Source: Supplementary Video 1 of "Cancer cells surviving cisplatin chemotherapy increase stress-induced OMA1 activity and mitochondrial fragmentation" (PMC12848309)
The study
The authors treat the human prostate cancer line PC3 with cisplatin (6 µM, 72 h), remove the drug, and culture the survivors in fresh medium for 10 days. They compare mitochondrial shape, dynamics and function in these survivors and in untreated cells.

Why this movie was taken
It belongs to the live imaging of mitochondrial dynamics (Supplementary Videos 1-4), which covers both groups. The file's caption does not name the group; from the video order and the size of the cells in the field it is most likely untreated control cells, but this is not certain. Mitochondria are stained with MitoTracker Green (shown in grey; nothing else is labelled). Single panel, 2D Airyscan confocal images (63x oil objective, 37 °C), background-subtracted, one image every 30 s; the printed clock (min:s) runs from 00:00 to 14:30 over 30 frames. Scale bar 10 µm.

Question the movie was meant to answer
How do the mitochondria in these cells move and change shape over about 15 min, and do individual mitochondria divide or join?

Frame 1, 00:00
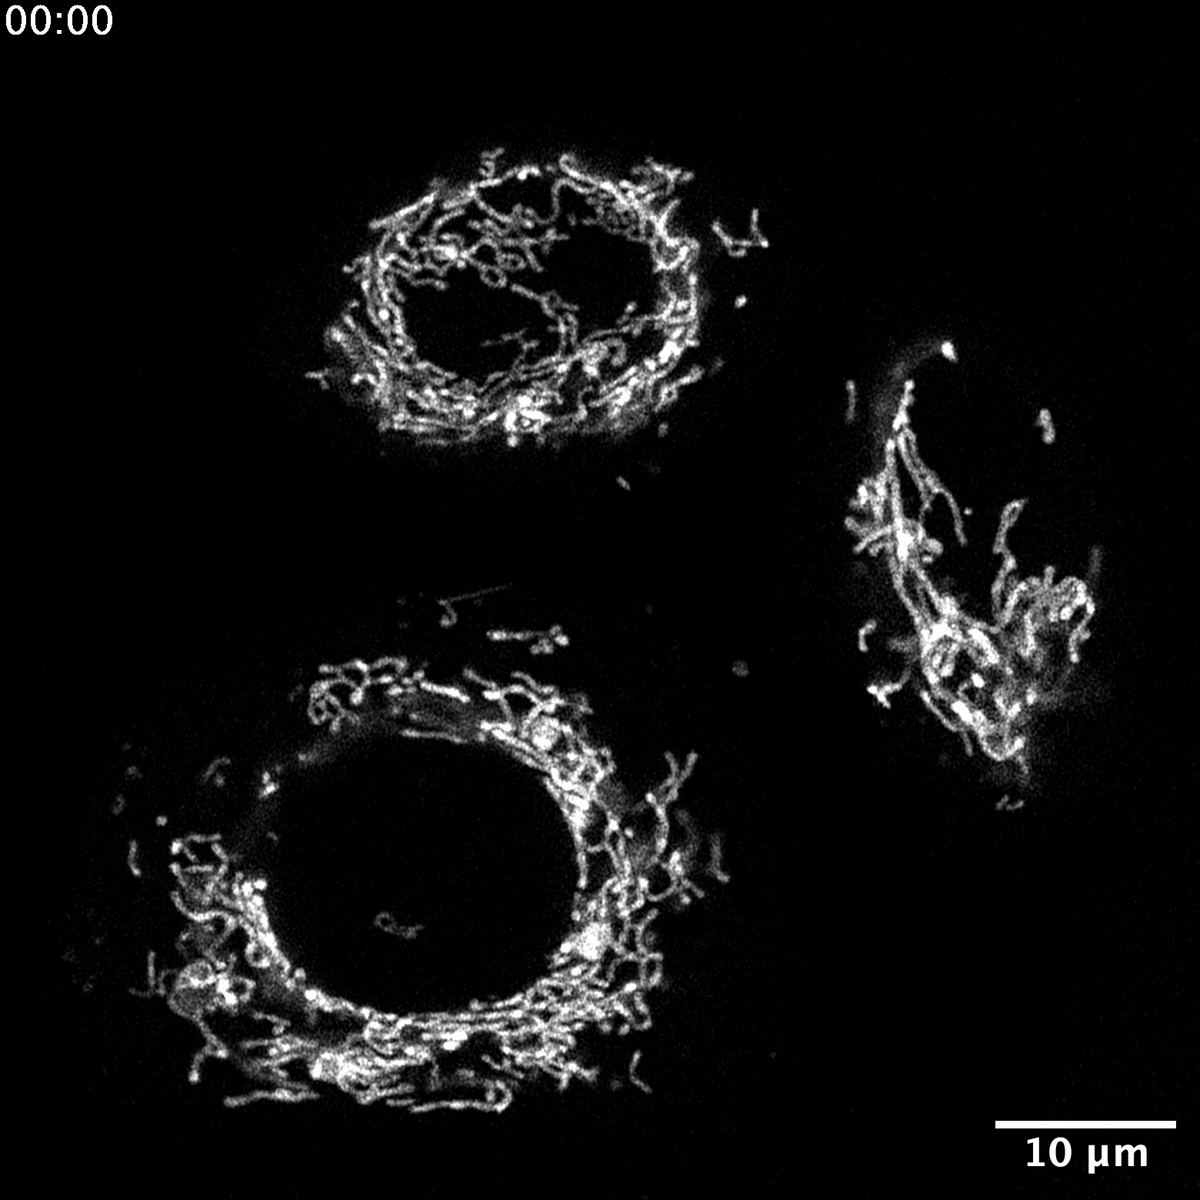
Three PC3 cells keep most of their mitochondria as long, branched tubules packed around the nucleus, so fusion appears at least to balance fission at the outset. MitoTracker Green accumulates in mitochondria and mainly shows where they are and their shape; its brightness is not a reliable readout of membrane potential. The nuclei are unstained and appear as hollows. The lowest cell's nucleus, about 17 µm across, is ringed by tubules, loops and denser knots, while tubules crossing the upper cell's hollow probably lie over or under its nucleus. In the third cell, the network is gathered along one side of a hollow that is probably its nucleus, with parallel tubules leading into a tangled mass. Short rods and dots lie mainly at the cell edges, either separate mitochondria or pieces of tubules leaving the optical plane.

In mammalian cells generally, Drp1 constricts and divides mitochondria, mitofusins and OPA1 join them, and kinesin and dynein carry them along microtubules. Remodelling lets mitochondria mix contents, isolate damaged parts and redistribute. The movie tests how actively these probably untreated cells do this, as a baseline for cisplatin survivors. One frame cannot separate true junctions from overlaps; a division or fusion needs ends that separate or stay joined over time.

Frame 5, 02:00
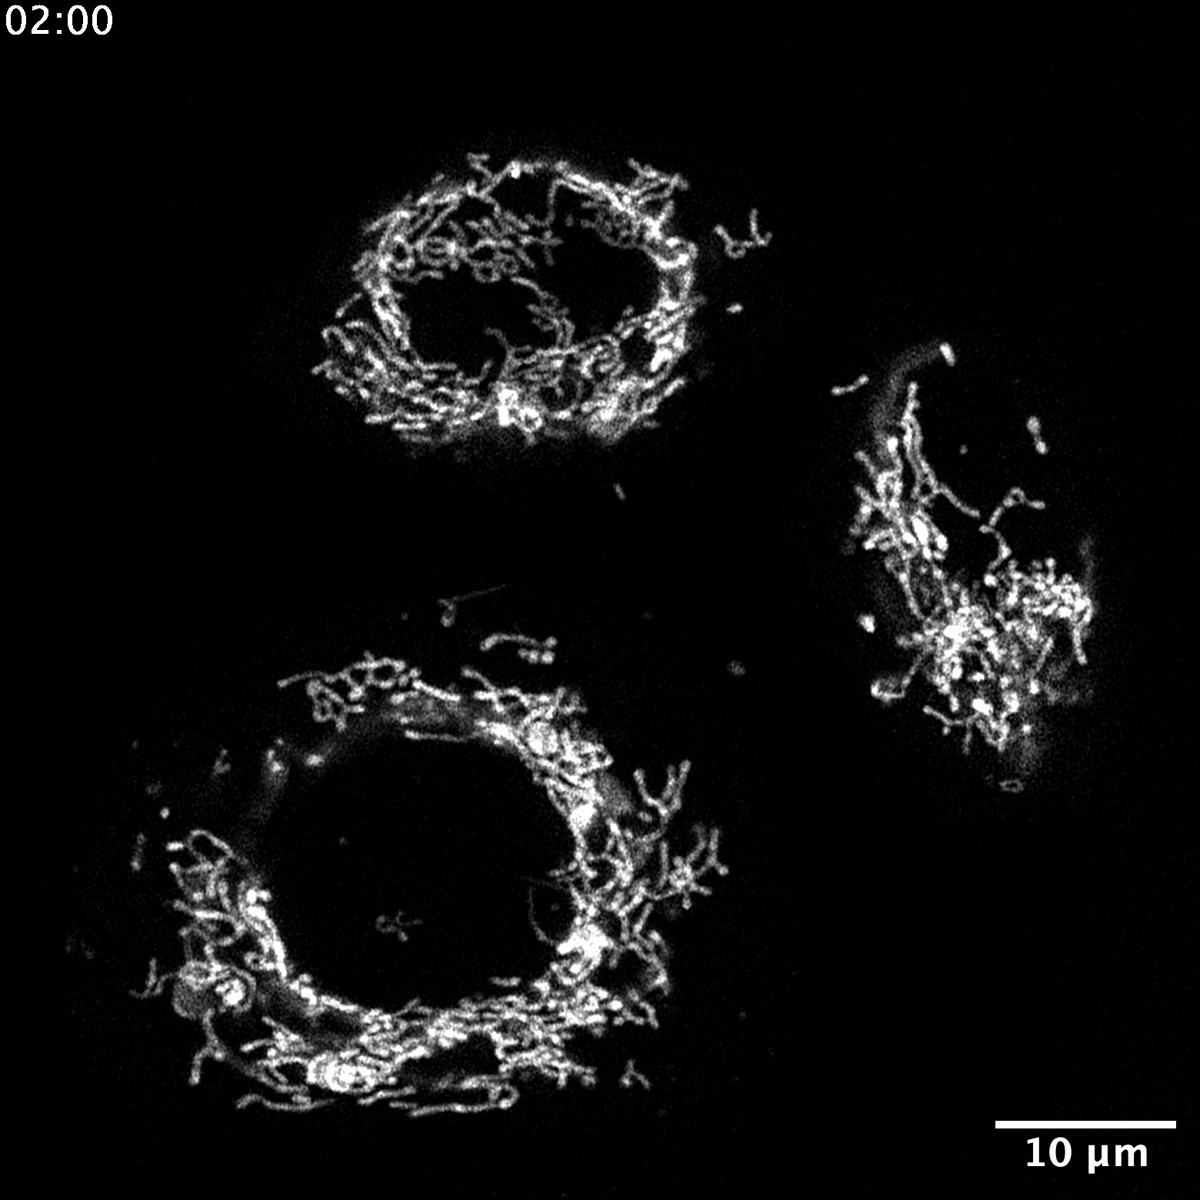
The third cell reorganises its mitochondria most visibly. Within two minutes, the long parallel tubules leading into its tangled mass give way to shorter, beaded segments and compact knots, a change already starting at 00:30. The upper cell's pattern shifts about as much overall, but without such beading. Fission may contribute, but tubules can also bead without dividing, and in such a dense tangle, segments leaving the optical plane look like breaks. Imaging light can provoke beading in other cells, so photostress is possible here too.

Mitochondria in this cell also move toward one another: a tubule reaches across the hollow and, by 02:00, its tip meets or nearly meets a branch rising from the mass, after a gap at 01:30. This is a candidate fusion, unproven until the two stay joined. A separate rod at the outer edge swings round between 01:00 and 01:30, so it is mobile, probably through cytoskeletal pulling.

The other two cells keep their perinuclear rings while remodelling locally; in the lowest, a fine thread bows out over or under the nucleus.

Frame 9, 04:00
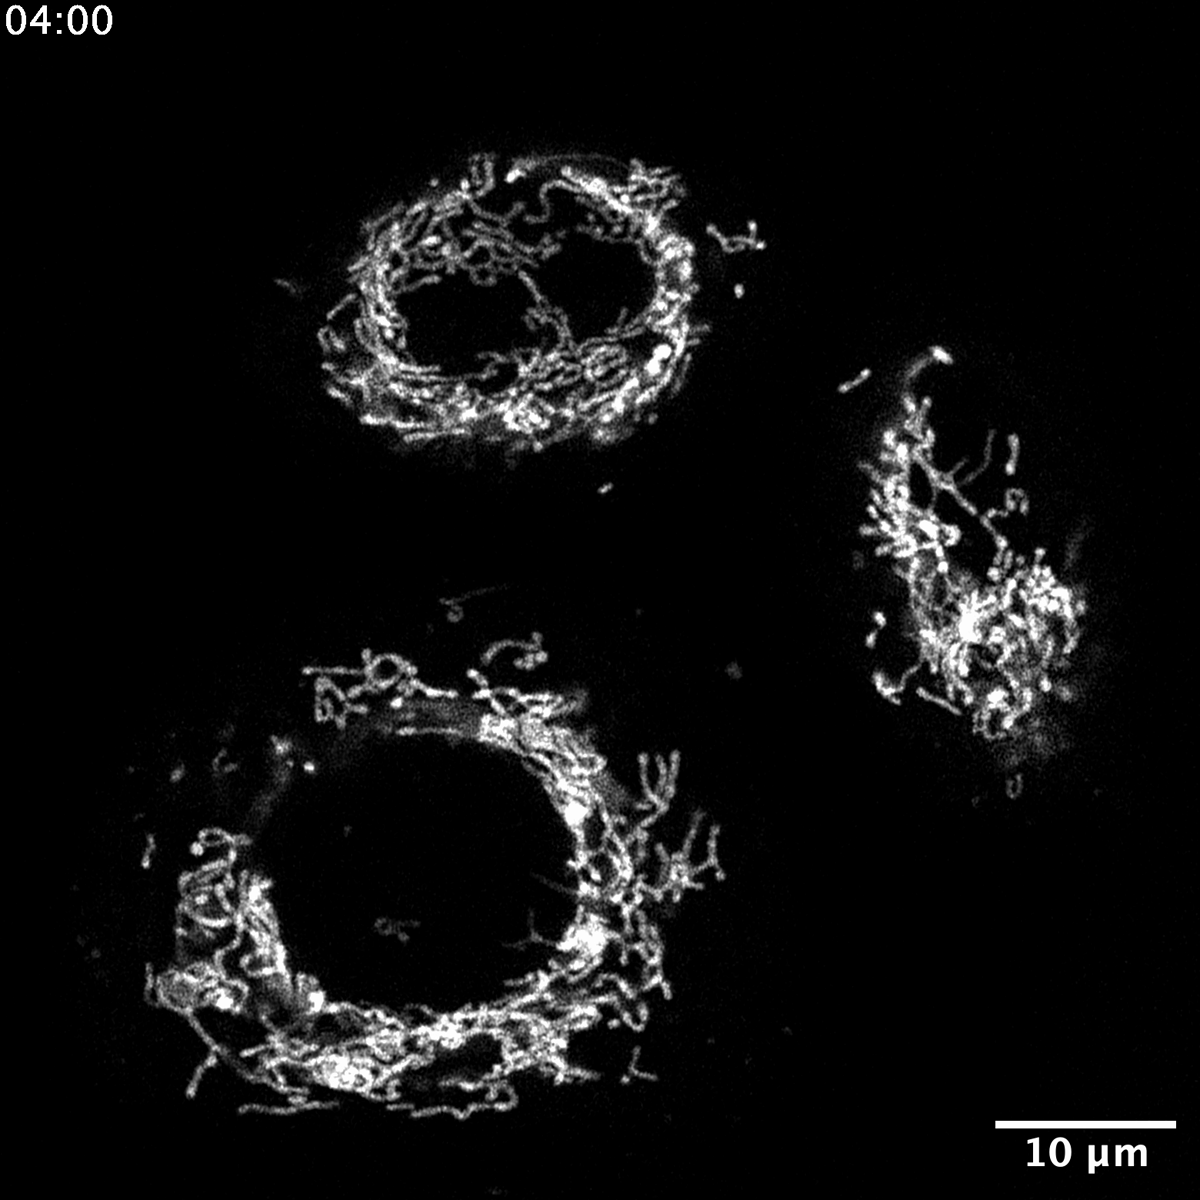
The third cell's mitochondria make and lose contacts within a minute or so, which weakens the candidate fusion. The tubule reaching across the hollow meets the branch from the tangled mass until about 02:30, stands apart from it at 03:00 and 03:30, then meets the same branch again by 04:00. Brief fusion followed by fission could do this, but so could touching without membrane merger, or ends shifting in depth.

The same tubule seems to send out a fine side thread at 03:00, which is shorter and kinked by 03:30, with a second, shorter thread beside it. In other cells, the kinesin KIF5B pulls such thin tubules out of mitochondria along microtubules (PMC7478960), so that is a plausible cause here.

The rod at this cell's outer edge looks dumbbell-shaped at 03:00 yet is still one piece at 04:00: narrowing need not end in division. The beaded mass has not broken into scattered fragments either. The other two cells keep their networks, and in the lowest, a short forked branch replaces the bowed thread.

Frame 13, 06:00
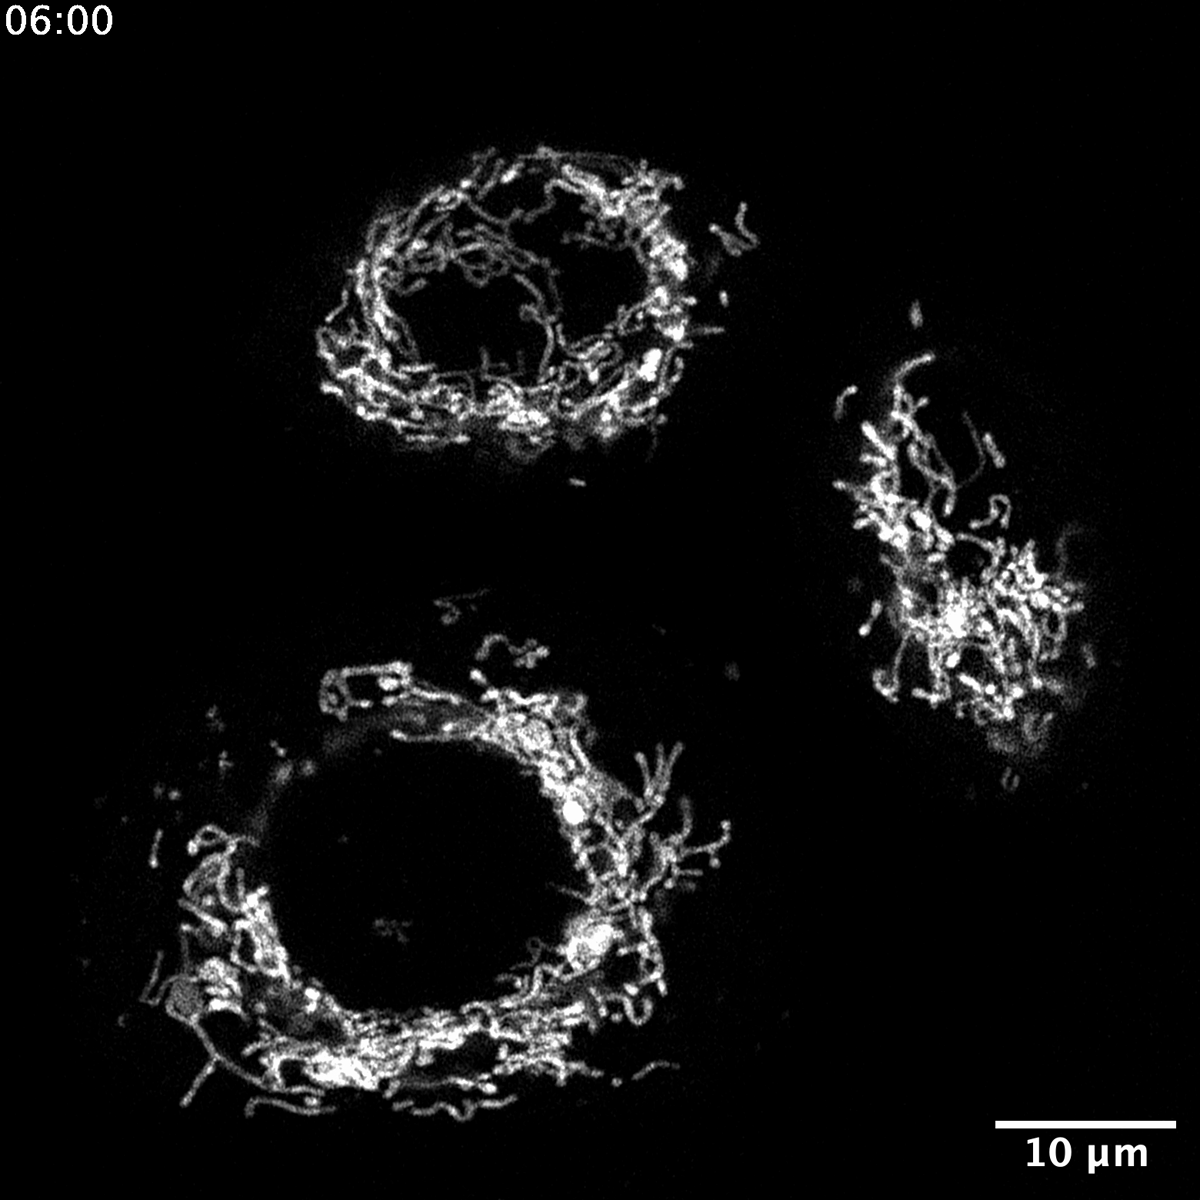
The third cell now gives two candidate divisions. At its tip, a curved tubule carries a bright end until 04:30; by 05:00 that end lies 1-2 µm beyond the tubule, and the two stay apart at 05:30 and 06:00. Drp1-driven scission followed by transport along microtubules would fit, although the bright end could have been a separate mitochondrion only touching the tubule, whose shaft was partly out of focus. In the hollow, the branch rising from the tangled mass curls its outer end into a loop by 05:00, and by 06:00 this outer part is a separate hook, with a clear gap from the part still on the mass.

The tubule crossing the hollow loses its contact with that branch by 05:30 and ends freely at 06:00, so this link again looks transient rather than a lasting fusion. Its fine side thread persists, and the outer rod turns upright and then bends, still in one piece.

On its side facing the upper cell, the lowest cell rearranges a looped tubule into an elongated closed loop, while the upper cell's crossing strand bends. Both perinuclear networks remain, so remodelling is local, with no general fragmentation.

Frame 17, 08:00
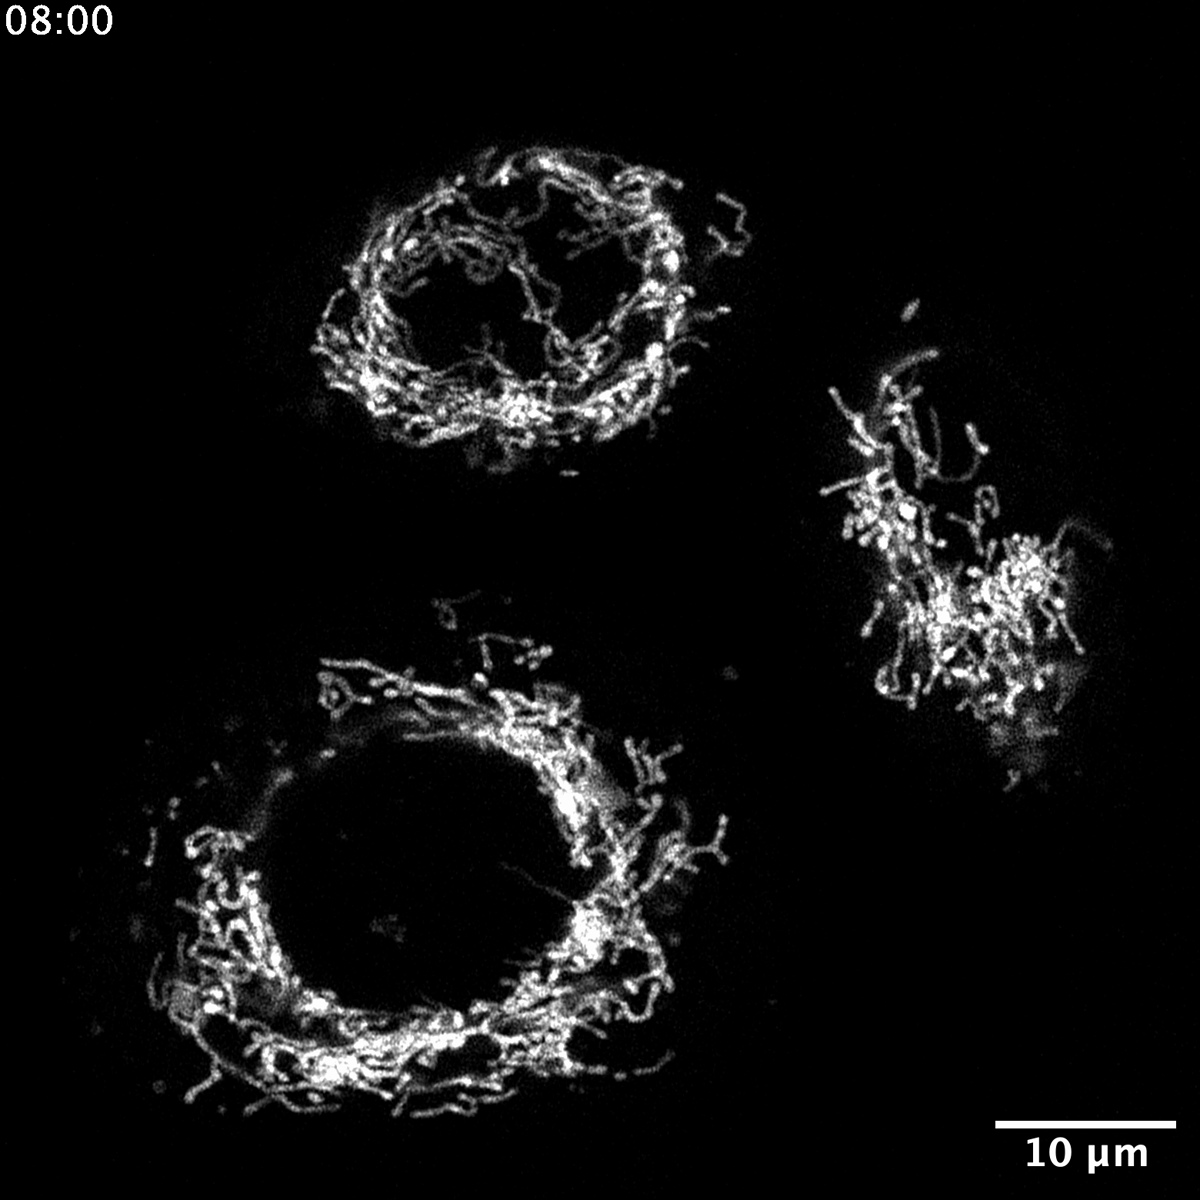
The third cell now shows joining as well as possible division. The outer rod, still separate at 06:30, reaches the end of a tubule at the network's edge by 07:00, and after a weaker link at 07:30 the two look like one bent tubule by 08:00. Nearby, the fine side thread of the crossing tubule curves alongside a bright rod lying loose in the hollow; by 07:30 they look continuous, and they still do at 08:00. Both are candidate fusions, with mitofusins and OPA1 probably merging the membranes, but contact or overlap in depth remains possible without evidence of shared contents. The hook that left the branch in the hollow also meets it again by 07:30, so separation there was reversible.

The bright end beyond the curved tubule has stayed detached since 05:00, which strengthens the case for division without excluding an earlier mere contact.

In the lowest cell, the elongated loop opens into a free-ended tubule beside a small ring, and a fine thread extends over or under the nucleus. At its outer margin, a small mitochondrion that was already separate touches a bead beside the network at 07:00-07:30 and is off it again by 08:00, a contact too brief to call fusion. All three networks persist, so candidate fusions and divisions coexist without net fragmentation.

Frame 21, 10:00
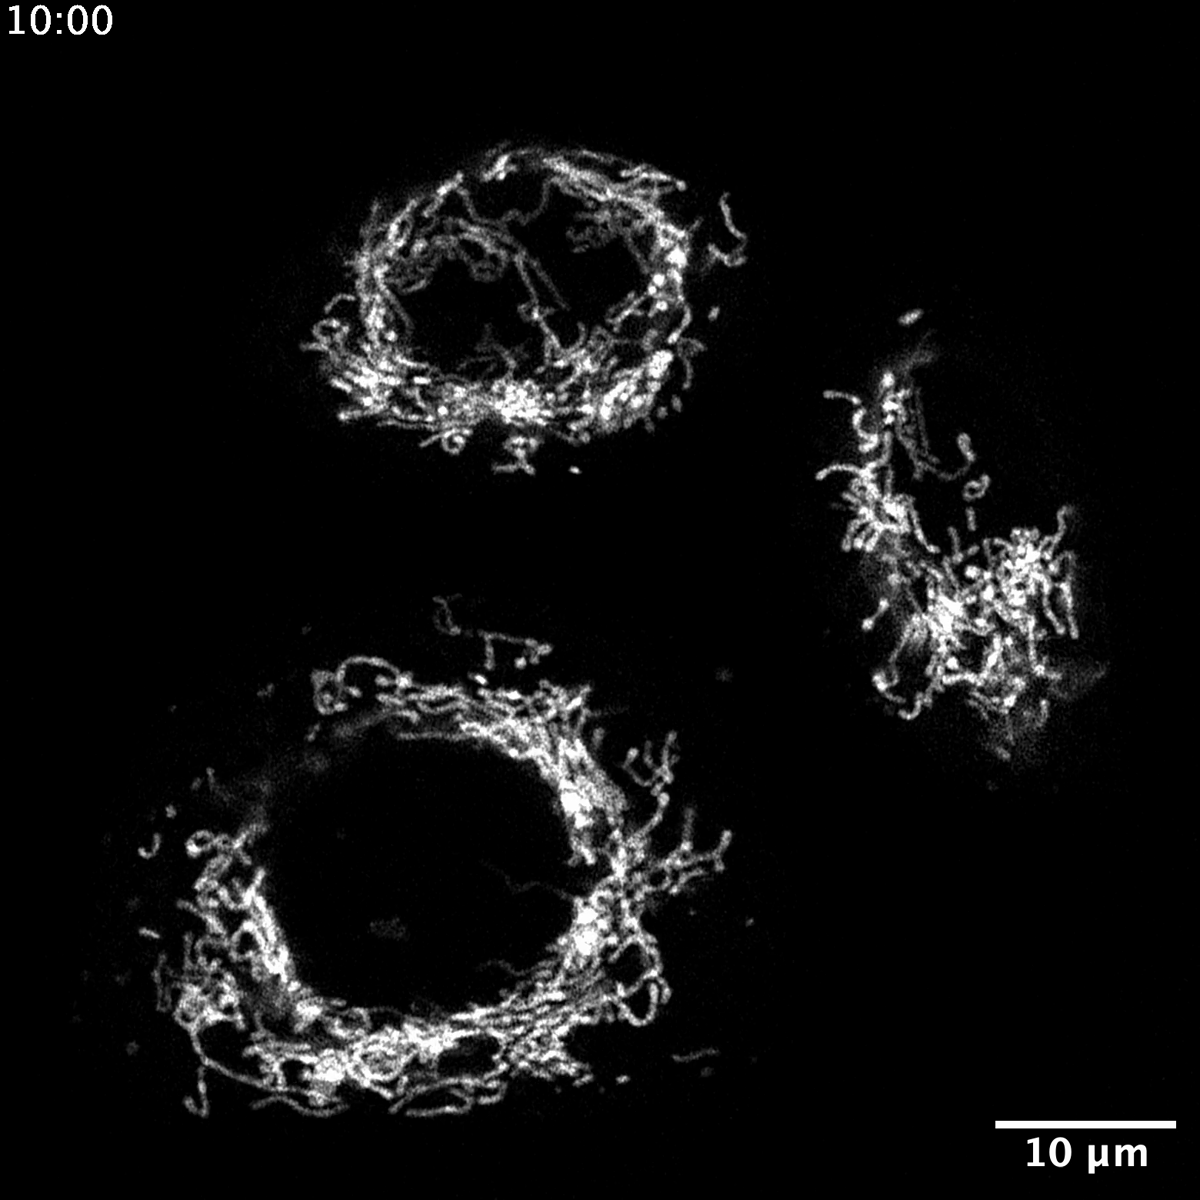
The third cell's mitochondria keep both joining and separating. The fine thread remains continuous with the bright rod in the hollow through 10:00, about 2.5 minutes after they met, which strengthens that candidate fusion. The outer rod also stays in line with its edge tubule through 09:30, but their link thins at 10:00. Nearby, the hook in the hollow closes into a ring on a stalk by 08:30; the stalk leaves the branch on the mass by 09:00, and by 10:00 it is a short rod clearly apart from the ring as well. Drp1-driven division could produce this, although a connecting stretch may simply have left the optical plane.

The lowest cell shows transport rather than division at its outer margin: the small mitochondrion that briefly touched a bead moves about 2 µm outward between 08:30 and 09:00 and ends up roughly 3 µm from it, probably carried along a microtubule. On the opposite side of the nucleus, the free-ended tubule bends back toward the small ring, a contact not yet shown to be fusion.

The upper cell's rim facing the third cell looks more beaded, but all three networks persist, so these changes still amount to local turnover.

